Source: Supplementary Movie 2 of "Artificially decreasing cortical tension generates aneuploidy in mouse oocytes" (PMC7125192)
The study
The authors artificially lower the tension of the cortex in mouse oocytes, follow them live through meiosis I, and ask what this does to the cell and its chromosomes. One tool is cVCA, a construct that forces Arp2/3-dependent (branched) actin nucleation at the cortex and, from earlier work, lowers cortical tension.

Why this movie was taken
It is part of the basic description of cVCA oocytes, filmed at high frequency to look at the cell on a short time scale. Top row: control oocyte, expressing Ez-mCherry (the ezrin part without VCA). Bottom row: oocyte expressing cVCA-mCherry. Left: transmitted light. Right: fluorescence, with Histone(H2B)-GFP (chromosomes) and the mCherry construct (cell cortex) both in grey. Filming starts 6 h 30 min after nuclear envelope breakdown, in meiosis I; one frame every 500 ms, first 75 frames shown (about 37 s). No clock is printed. Scale bar 10 µm.

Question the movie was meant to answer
What is the shape of control and cVCA oocytes, and how does it behave over seconds?

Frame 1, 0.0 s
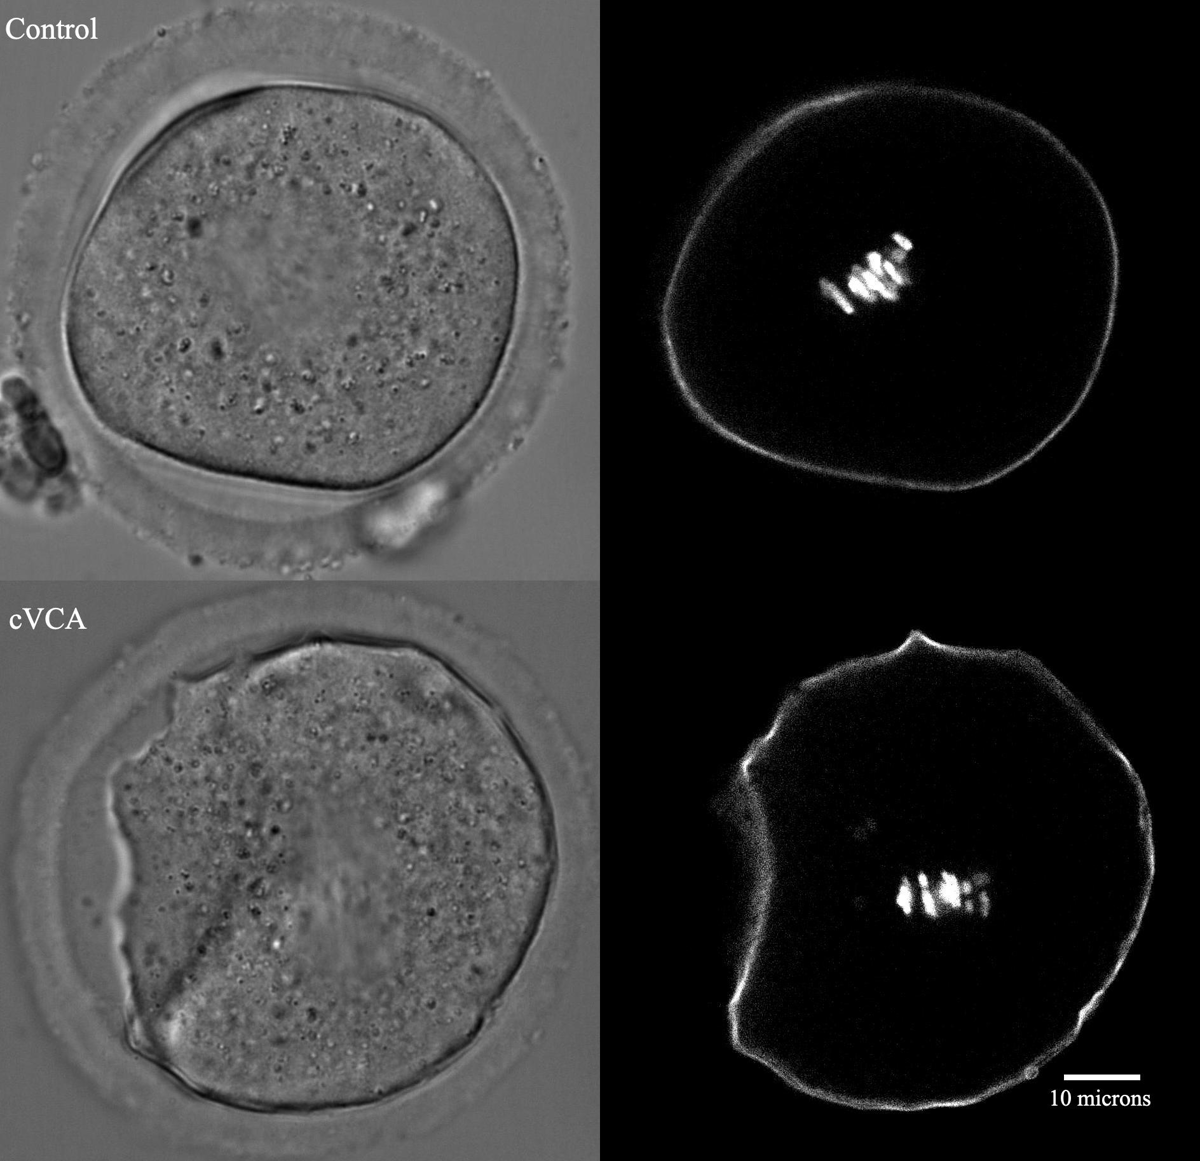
Each mouse oocyte is a large cell inside its zona pellucida, with a thin actomyosin cortex beneath the membrane that sets surface tension and a spindle that must separate paired homologous chromosomes. In earlier work, tension falls during normal meiosis I as Mos/MAPK signalling drives Arp2/3 to build a thick branched actin layer that excludes myosin-II from the cortex. This softening helps the spindle move off-centre for a very unequal division. cVCA forces that branched nucleation, and the experiment asks what an overly slack surface does to shape over seconds.

Both cells are in meiosis I before anaphase. H2B-GFP shows bivalents gathered into a plate and elongated across it, presumably along the spindle axis, and a granule-poor zone in transmitted light marks the spindle region. Neither plate has reached the cortex in this plane.

The surfaces already differ. The control cortex, marked by Ez-mCherry, is smooth and convex, though not perfectly round, as expected if tension evens out curvature. The cVCA cortex has pointed corners, ripples and a broad concave flank that leaves a wide perivitelline gap. Low tension probably lets such folds persist, although local pulling or contraction could also make them. One frame cannot say whether they are static or moving.

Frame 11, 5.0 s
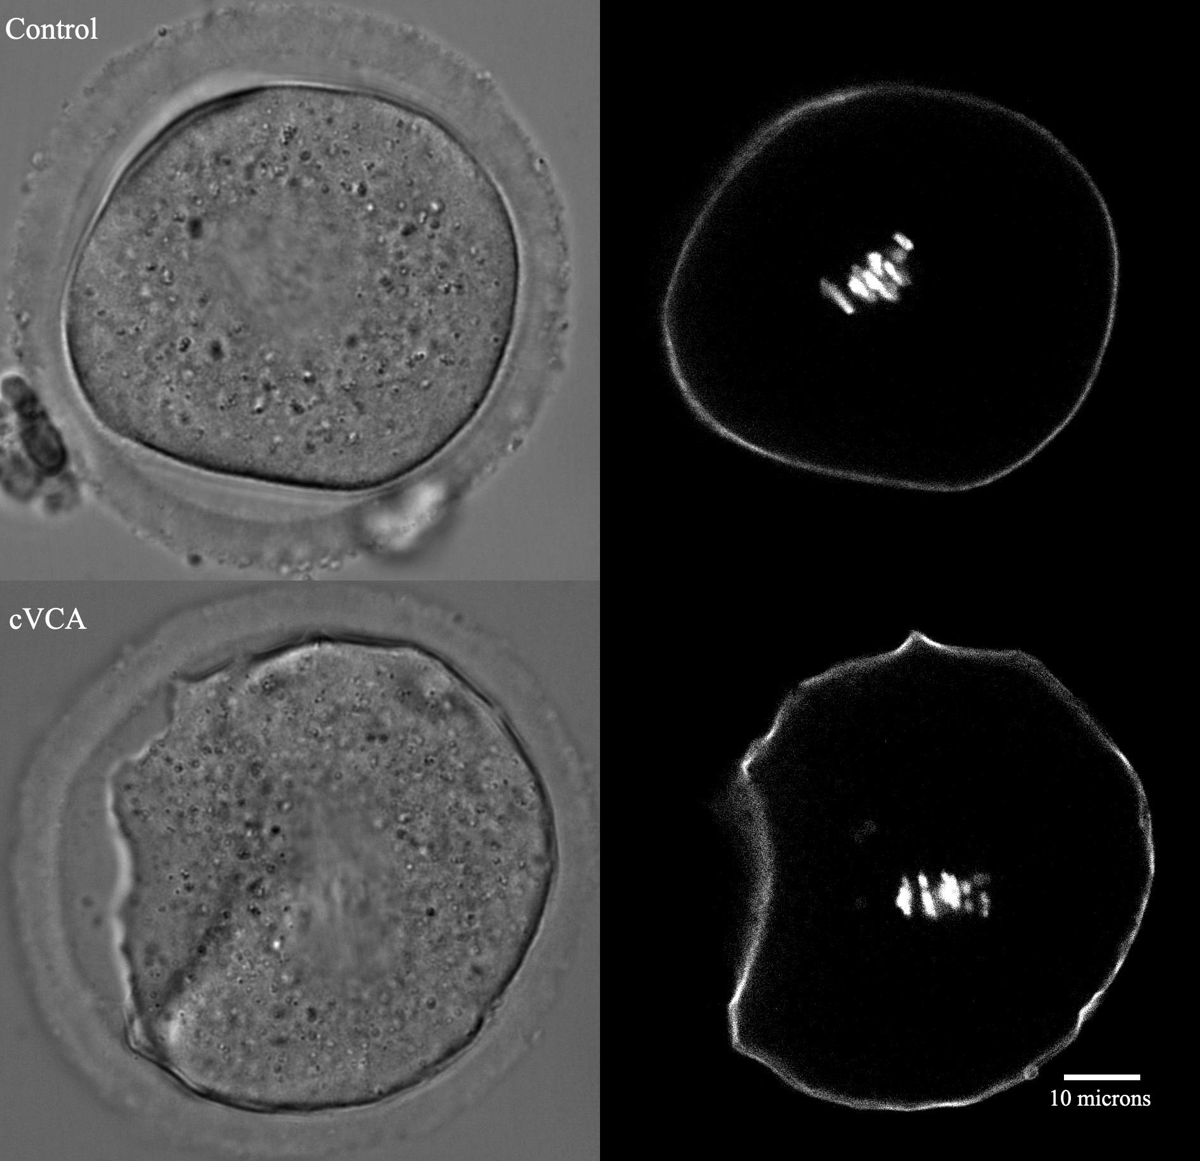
Neither oocyte changes shape measurably over these five seconds, so the cVCA folds are not fast fluctuations. Its pointed corners, ripples and concave flank stay in place, and the cVCA signal remains strongest at the same corners. Blebs in other cells usually swell within seconds to tens of seconds, and nothing here behaves that way. The folds therefore look like a standing deformation. One likely reason is that a slack cortex has little force to pull corners flat, so relaxation is slow. A steady local pull could also hold them, and actin filaments may be turning over beneath an unchanged outline.

The control cortex also holds its smooth contour, and both chromosome plates keep their position and arrangement, as expected on this timescale. The cytoplasm is not frozen: some granules shift slightly or pass in and out of focus, probably through thermal and motor-driven agitation, without visibly moving either surface.

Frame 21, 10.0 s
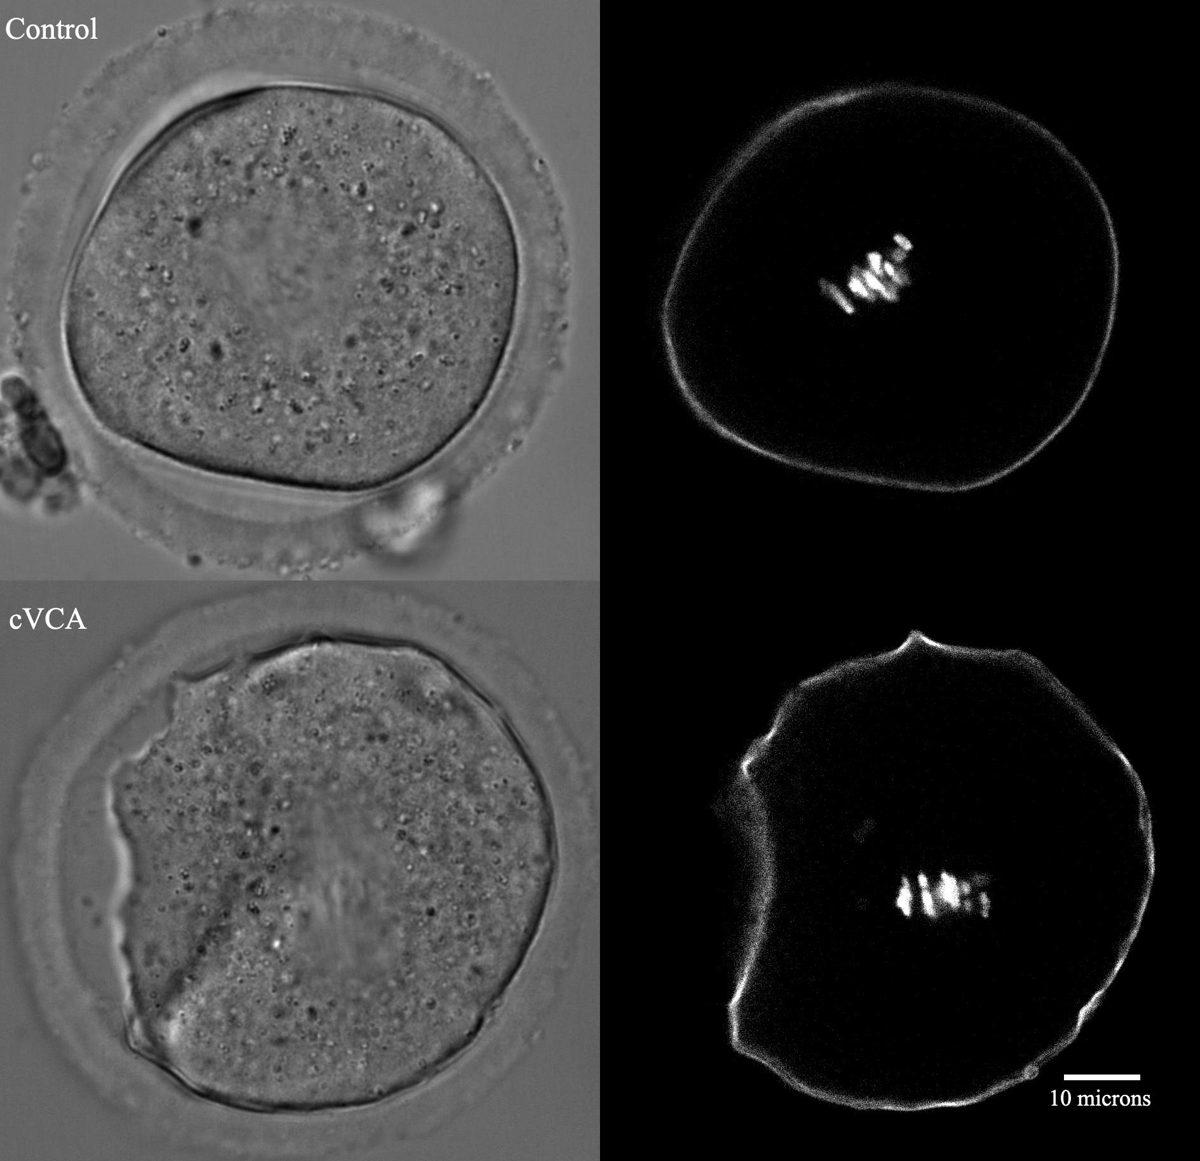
Neither oocyte's outline moves by more than about 0.1 µm in transmitted light, so the cVCA deformation now looks stable over ten seconds. Its corners and concave flank persist while granules jiggle, suggesting that cytoplasmic agitation is too weak, or too local, to reshape even this soft cortex visibly. In mouse oocytes such agitation depends largely on actin, since droplets almost stop moving without filaments [PMC7054987, prophase I]. Control granules move further (typically 0.14 µm in 10 s) than cVCA granules (0.07 µm), but stained vesicles in another pair from this study show the opposite, so this is probably variation between cells. Low tension does not mean a fluttering surface here; slow relaxation or a sustained pull would both fit.

The flank is probably a sloping, three-dimensional dent: the cVCA-labelled cortex lies 4–6 µm inside the edge seen in transmitted light, although the outlines match on the opposite side and at the lower corner. Its signal is diffuse there, as expected for a tilted surface. The brighter corners may likewise hold more folded cortex per optical section, so they need not mark stronger actin nucleation.

The control cortex stays smooth, and both sets of bivalents keep their arrangement, with no sign of anaphase.

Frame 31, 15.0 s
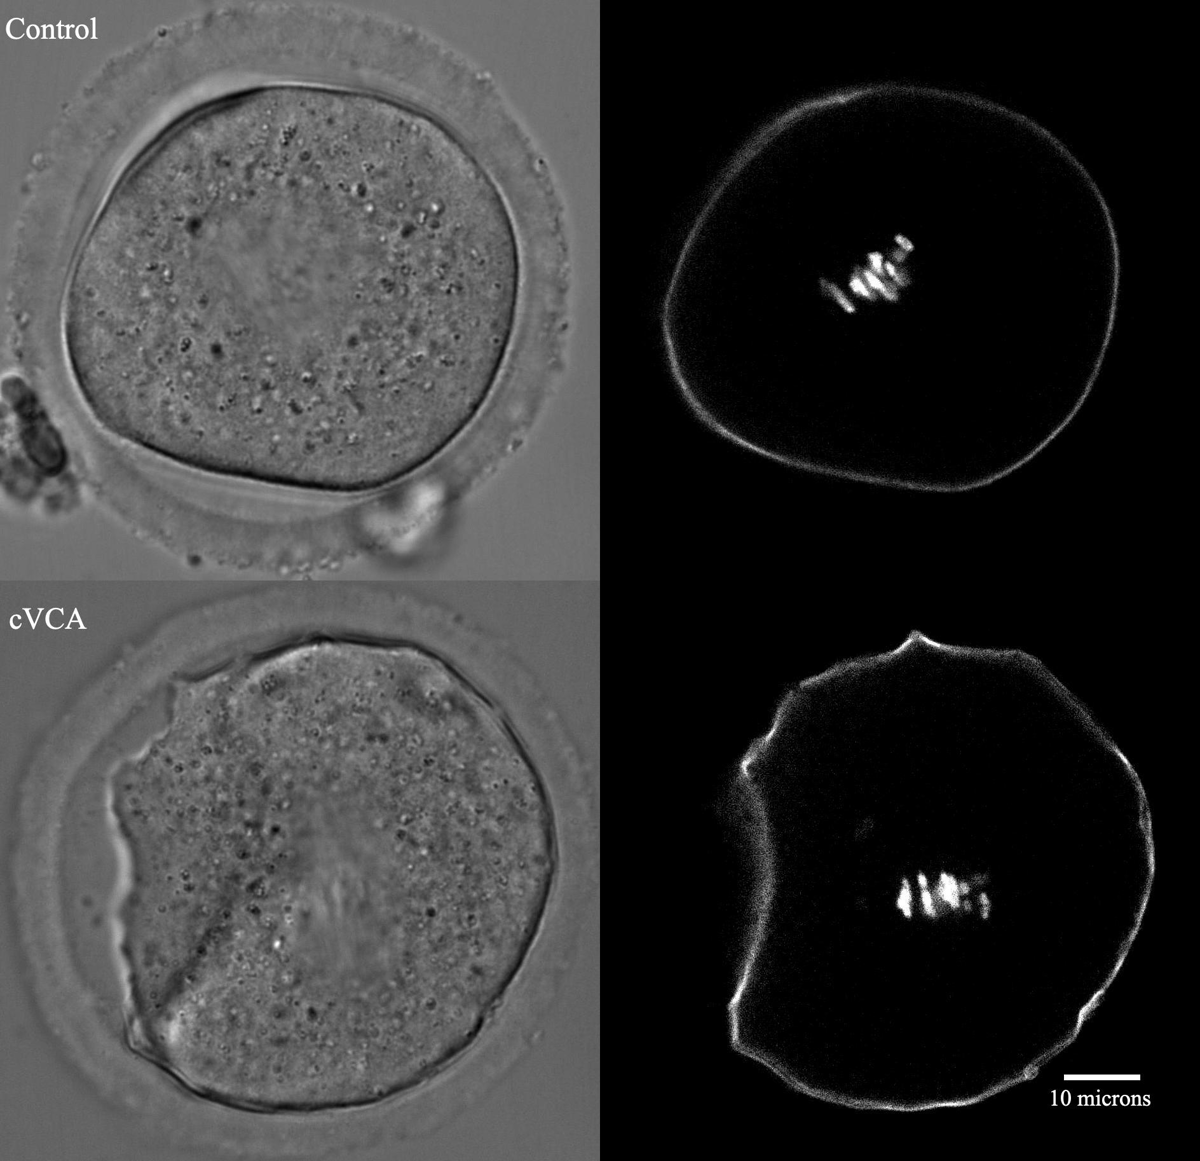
The cVCA oocyte keeps its deformation for a fifteenth second: its transmitted-light edge has not moved, and even the sharp peak of the labelled cortex, where surface tension should flatten the membrane fastest, stays within about 0.1 µm of its height. Any relaxation must therefore be very slow, or something is holding the peak out. A branched actin network can hold its shape for seconds while remodelling over minutes, so a soft but viscous cortex could explain this, though the movie measures neither tension nor actin turnover.

The control cortex remains smooth, and both chromosome plates keep their arrangement.

In the cVCA oocyte, faint signal between the plate and the concave flank comes from two touching, hollow rings, each just under 2 µm wide, plus a weaker separate spot. They sit among the granules bordering the spindle zone. The rings are dimmer than at 10 s but have not moved. Hollow, rounded outlines suggest vesicles better than rod-like bivalents, but both markers share one display, so their identity stays open.

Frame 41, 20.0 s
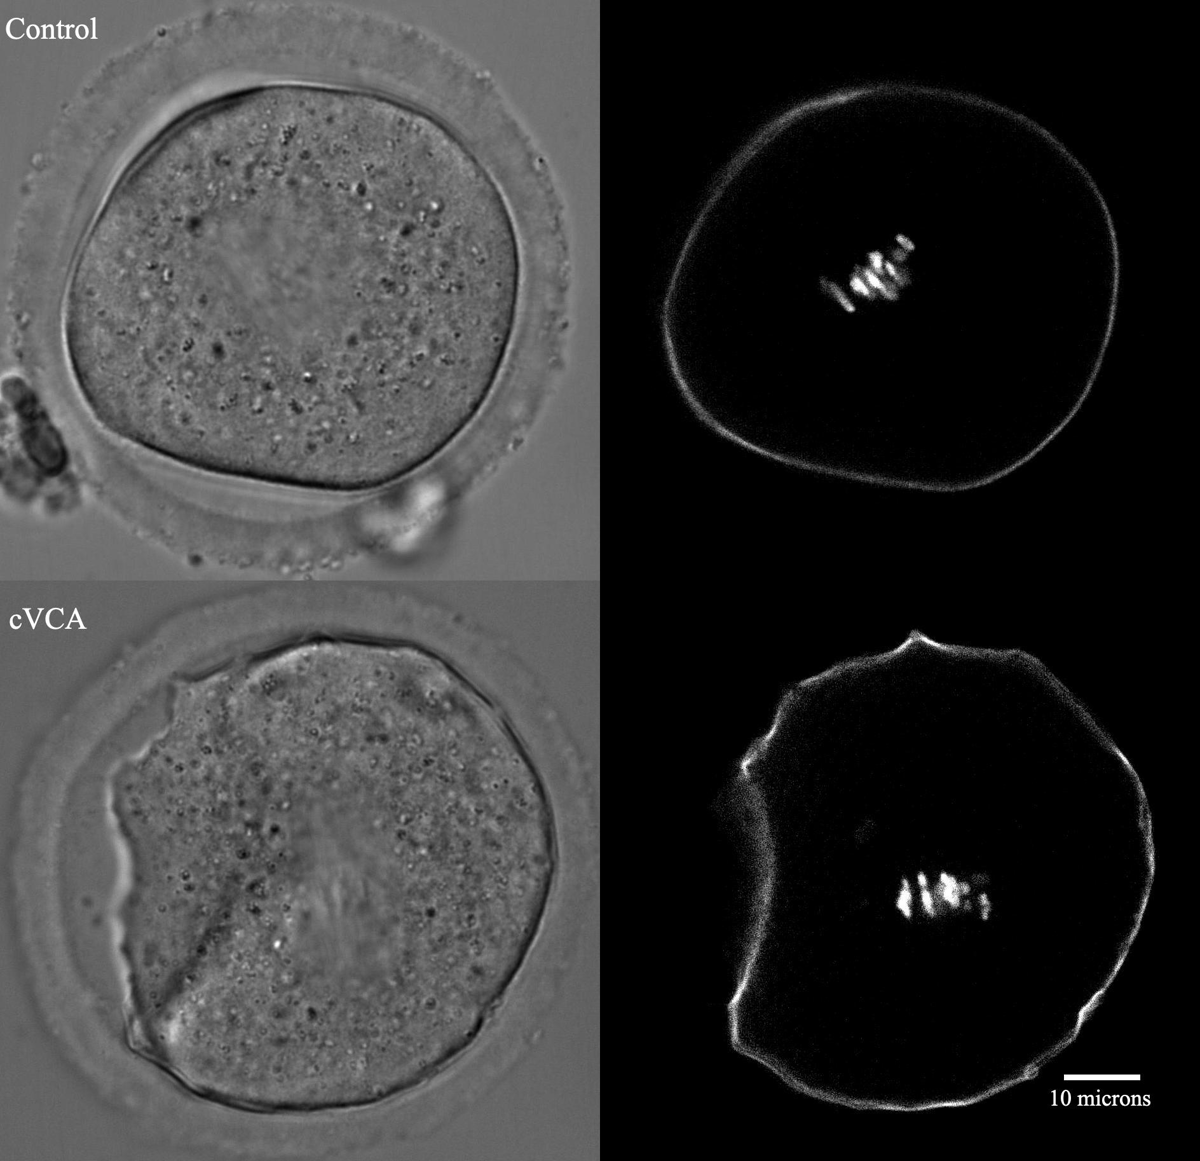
The cVCA oocyte still holds its deformed shape at twenty seconds: its peak and corners stand and its transmitted-light edge is unmoved, and the control cortex keeps its smooth curve. The labelled concave flank, however, now lies about 0.2 µm further inward than at the start, and the wall just above its upper corner has shifted outward by roughly 0.4–0.5 µm. Both surfaces are tilted, so a small change in focus or a slow slide of the cortex could cause this; steep cortex on the opposite side does not shift.

What holds the corners out is unresolved. The lower corner of the flank lies close to the zona pellucida, so local adhesion could pin it there, but the labelled upper corner stands several micrometres away from the zona in this plane. Slow, viscous relaxation is the more general guess.

Both sets of bivalents keep their arrangement, so neither spindle visibly shifts or begins anaphase. The paired rings beside the cVCA plate are in the same place and have faded to about half their starting signal.

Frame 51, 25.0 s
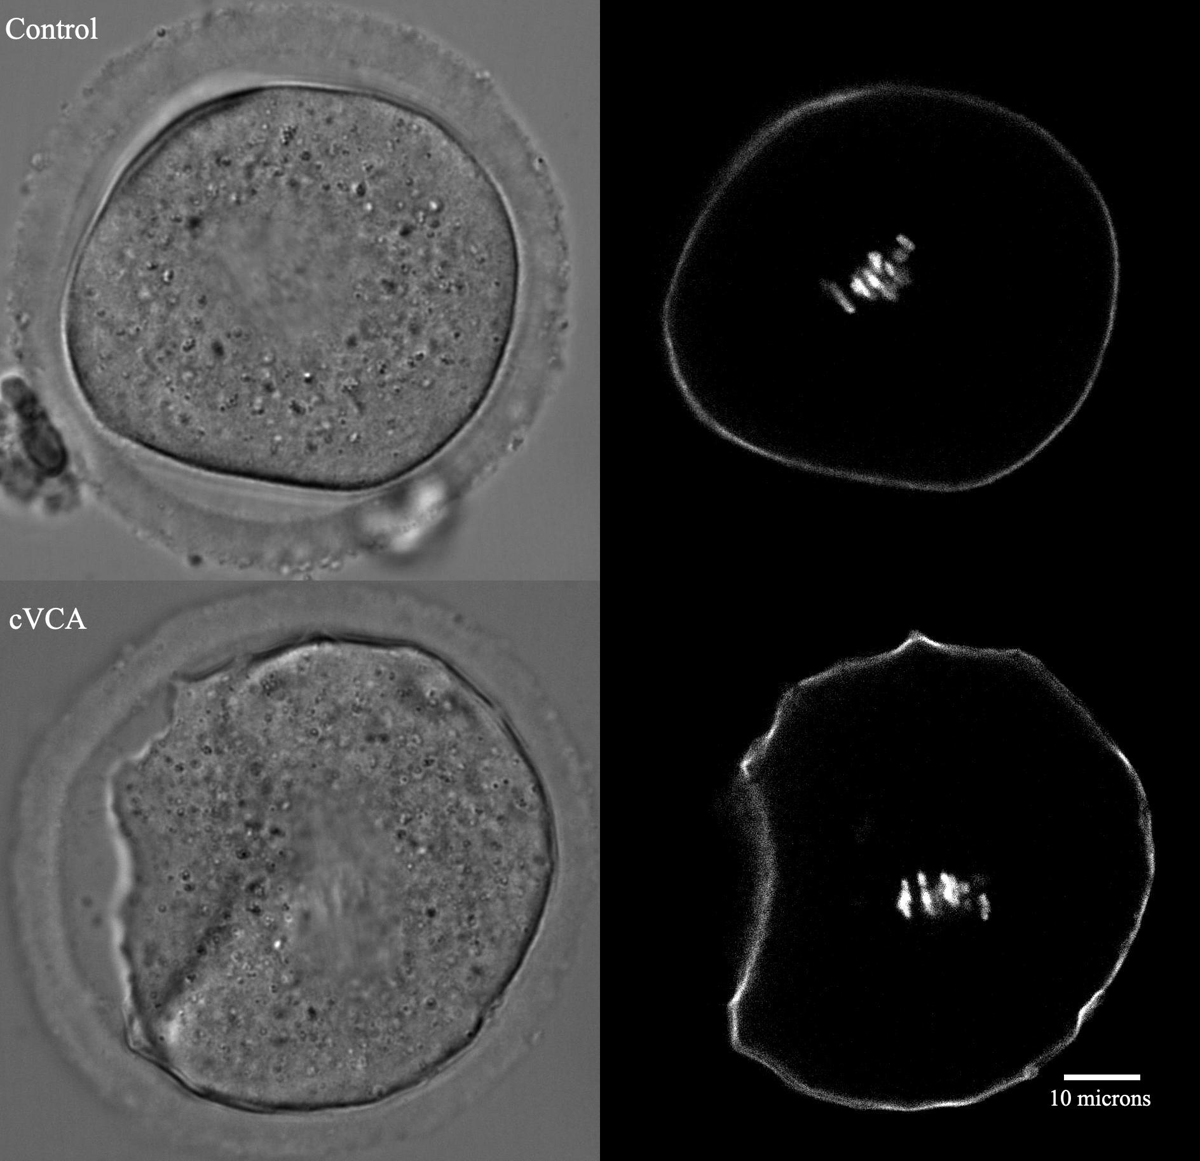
The cVCA deformation has persisted for twenty-five seconds without relaxing or folding visibly further: the cell's edge in transmitted light stays put, and the cortex keeps its peak, corners and concave flank. The control cortex keeps its smooth curve. The labelled flank continues its slow inward shift, now about a quarter of a micrometre, and its most diffuse signal weakens. The silhouette does not follow, so the optical section is probably meeting a sloping surface at a slightly different level, although real sliding cannot be excluded.

A branched network that resists bending, or relaxes slowly, could hold the corners out; the movie cannot separate these.

A small cVCA-labelled ring set in the cortex, just under 2 µm wide, is losing the clear outline of its cell-facing side. It neither grows nor moves, so it does not behave like an expanding bleb.

Both sets of bivalents keep their arrangement, with no anaphase. The paired rings beside the cVCA plate are dimmer again but still in place, in step with a steady fade.

